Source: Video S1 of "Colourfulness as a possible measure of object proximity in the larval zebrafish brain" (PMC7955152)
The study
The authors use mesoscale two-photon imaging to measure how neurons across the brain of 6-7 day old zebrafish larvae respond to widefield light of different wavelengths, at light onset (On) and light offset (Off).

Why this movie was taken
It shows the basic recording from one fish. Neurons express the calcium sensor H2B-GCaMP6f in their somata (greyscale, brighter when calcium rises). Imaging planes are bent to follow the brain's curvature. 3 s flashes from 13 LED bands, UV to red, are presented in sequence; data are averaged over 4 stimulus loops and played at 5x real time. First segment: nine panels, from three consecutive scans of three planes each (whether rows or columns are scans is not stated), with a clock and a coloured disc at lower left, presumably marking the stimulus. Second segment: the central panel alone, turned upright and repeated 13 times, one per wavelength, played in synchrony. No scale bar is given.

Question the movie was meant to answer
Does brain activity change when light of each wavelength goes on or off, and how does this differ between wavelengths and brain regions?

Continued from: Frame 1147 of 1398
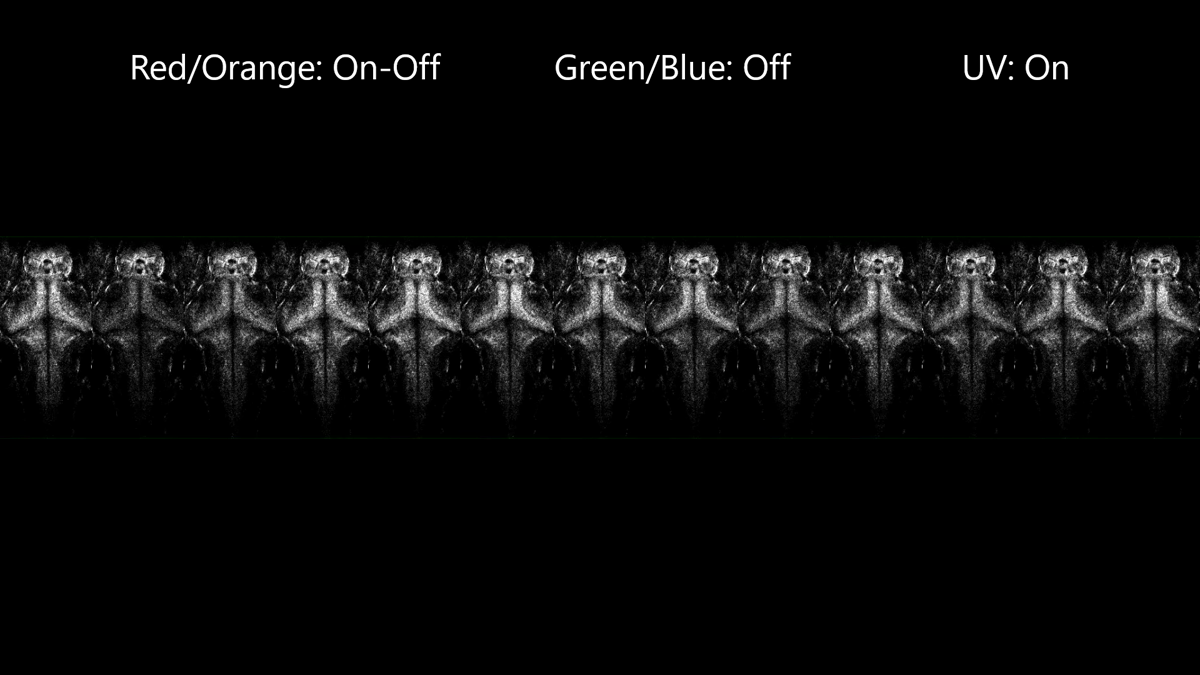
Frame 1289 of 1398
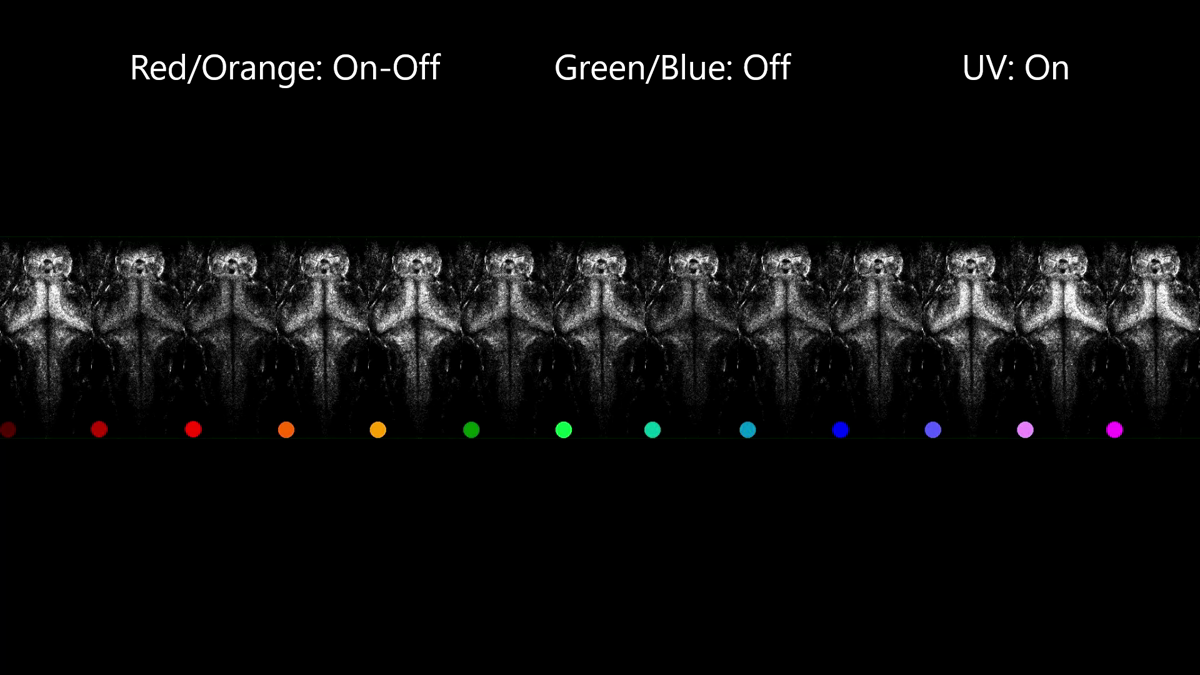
Tectal neurons repeat the same wavelength-dependent cycle with no visible rundown. The matching phases look almost identical about 6 s apart, as expected from a replay, so they add no evidence about trial-to-trial reliability or adaptation.

On drive is again strong in the tectal bands for the first red and the three shortest-wavelength panels, which start to fade before the light ends. Off drive differs in how long it lasts. Amber and most green-to-blue panels brighten within about 1 to 1.5 s of offset and then fade. The third red rises in the tectum about as quickly but does not fade, and the tissue behind the tectum keeps gaining until late in the dark, when UV is dim. Longer-lasting retinal Off cells, or activity kept going in downstream circuits, could sustain it.

The third red then drops abruptly as the lights return. This is not suppression by light: the replay has jumped back to the calcium left by the second red. Orange starts bright because it inherits the third red's lasting response.

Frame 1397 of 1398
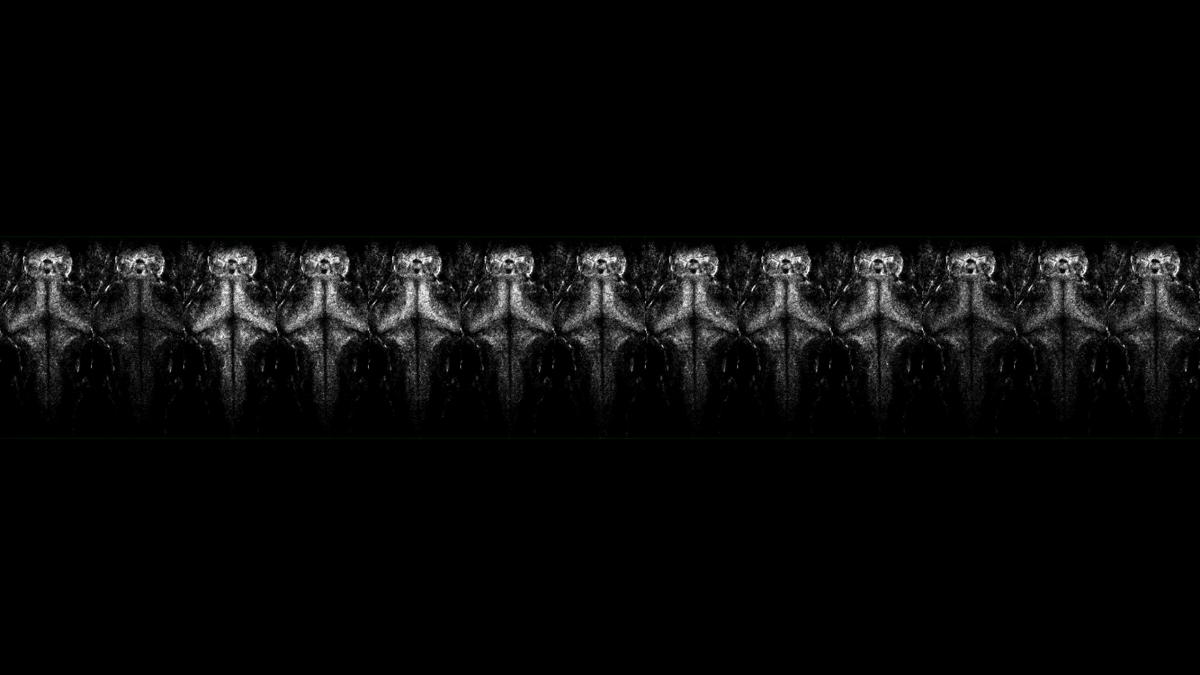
Tectal neurons complete the cycle once more and end in the dark with calcium that depends on the wavelength just seen. The three shortest-wavelength panels surge within the flash, fade before offset and keep falling, so UV ends dim without an Off response. The first red also surges and fades, but holds a plateau around offset before falling. Amber and most green-to-blue panels rise after offset and then ease, while the third red rises after offset and stays bright. The second red sinks to the lowest level of all, so the third red's rise must be new drive.

One region thus switches from mixed On and Off to Off to On across the spectrum, probably because cone signals oppose one another in the retina before reaching the tectum. In other work, larval bipolar cells pair Off circuits from red, green and blue cones with On signals from UV cones [PMC8669161]. UV-driven activity in the tectum would suit prey detection, though behaviour is not tested here.

Cells in the forebrain ring change by only about a tenth. One fish, averaged and replayed, cannot show how variable these responses are.

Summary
The larval zebrafish midbrain turns light steps into calcium changes whose timing depends on wavelength. Cones drive retinal On and Off ganglion cells, which feed the tectum and neighbouring targets. H2B-GCaMP6f reports the result in nuclei, with a lag. At the first red flash (0 s), midbrain calcium rose within about 1 s, faded during the light and paused in its fall after offset. The second red (6 s) evoked almost nothing. The third (12 s) gave a modest On rise, then a much larger Off response from about 15.4 s. Orange (18 s) gave mainly an Off rebound, amber (24 s) On and a strong Off, and green to blue (30 to 54 s) mainly Off. The three shortest bands, from 60 s, drove rapid On surges that faded before offset.

The aligned plane repeats this. The bright forebrain outline and the cells around the midline cores barely changed, but cells beside the midline in the deep forebrain lobes followed the midbrain. Opposing cone signals probably cause the switch, as known retinal circuits would allow [PMC8669161], with adaptation and inhibition shaping each decay; neither cones nor inhibition were tested.

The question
Activity does change at light onset and offset, and the balance shifts with wavelength: mixed On and Off at long wavelengths, mainly Off from green to blue, and On from violet to UV. The movie shows this clearly for the tectum of this fish, best in frames 1123–1147 and 1289–1397, with the time course in frames 451–487, 547–551, 815 and 935. Regional differences are answered only partly: the tectum gains most in absolute brightness, while the hindbrain is dimmer but changes by a similar fraction in many panels. Sets of planes also differ, and depth cannot be separated from scan. Carry-over between flashes, a fixed wavelength order, averaging and replay prevent judgement of sensitivity, variability or single-cell tuning.

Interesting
1. The three reds differ sharply: mainly On, almost no response, then On with a large, lasting Off (frames 461, 547–551, 1123, 1397). Small shifts in cone balance could reverse the net drive, but intensity or flash history could matter. The first response is least secure, because the tectal bands start the averaged loop well above where UV left them (frames 451, 935), so the start of scanning or a gap may contribute. I am confident of the difference, not the cause. Randomised, photon-matched flashes with longer gaps and a dark lead-in, plus red-cone ablation, would test it.

2. The UV surge is not confined to visual circuits (frames 935, 1123). In the aligned plane the tectal bands, the tissue behind them and the hindbrain rise to about 1.9, 1.75 and 2.0 times their starting level, although the tectum gains most in absolute terms. UV drive may therefore reach premotor areas, perhaps serving prey detection. I am fairly confident of the spread, less of its meaning, since low brightness makes hindbrain ratios uncertain. Regional single-cell measurements with UV-cone ablation and prey-like UV spots would test this.

3. Orange light may actively suppress tectal cells. In the aligned plane they hold a level plateau after the third red, fall only once orange comes on, and rebound when it ends (frames 1135, 1147). In teal the fall began in the dark and only slowed in light, so decay is enough there. Confidence is moderate to low, because a delayed end to the red Off response would look similar. Orange flashes given from a settled baseline, with local inhibition blocked, would decide.

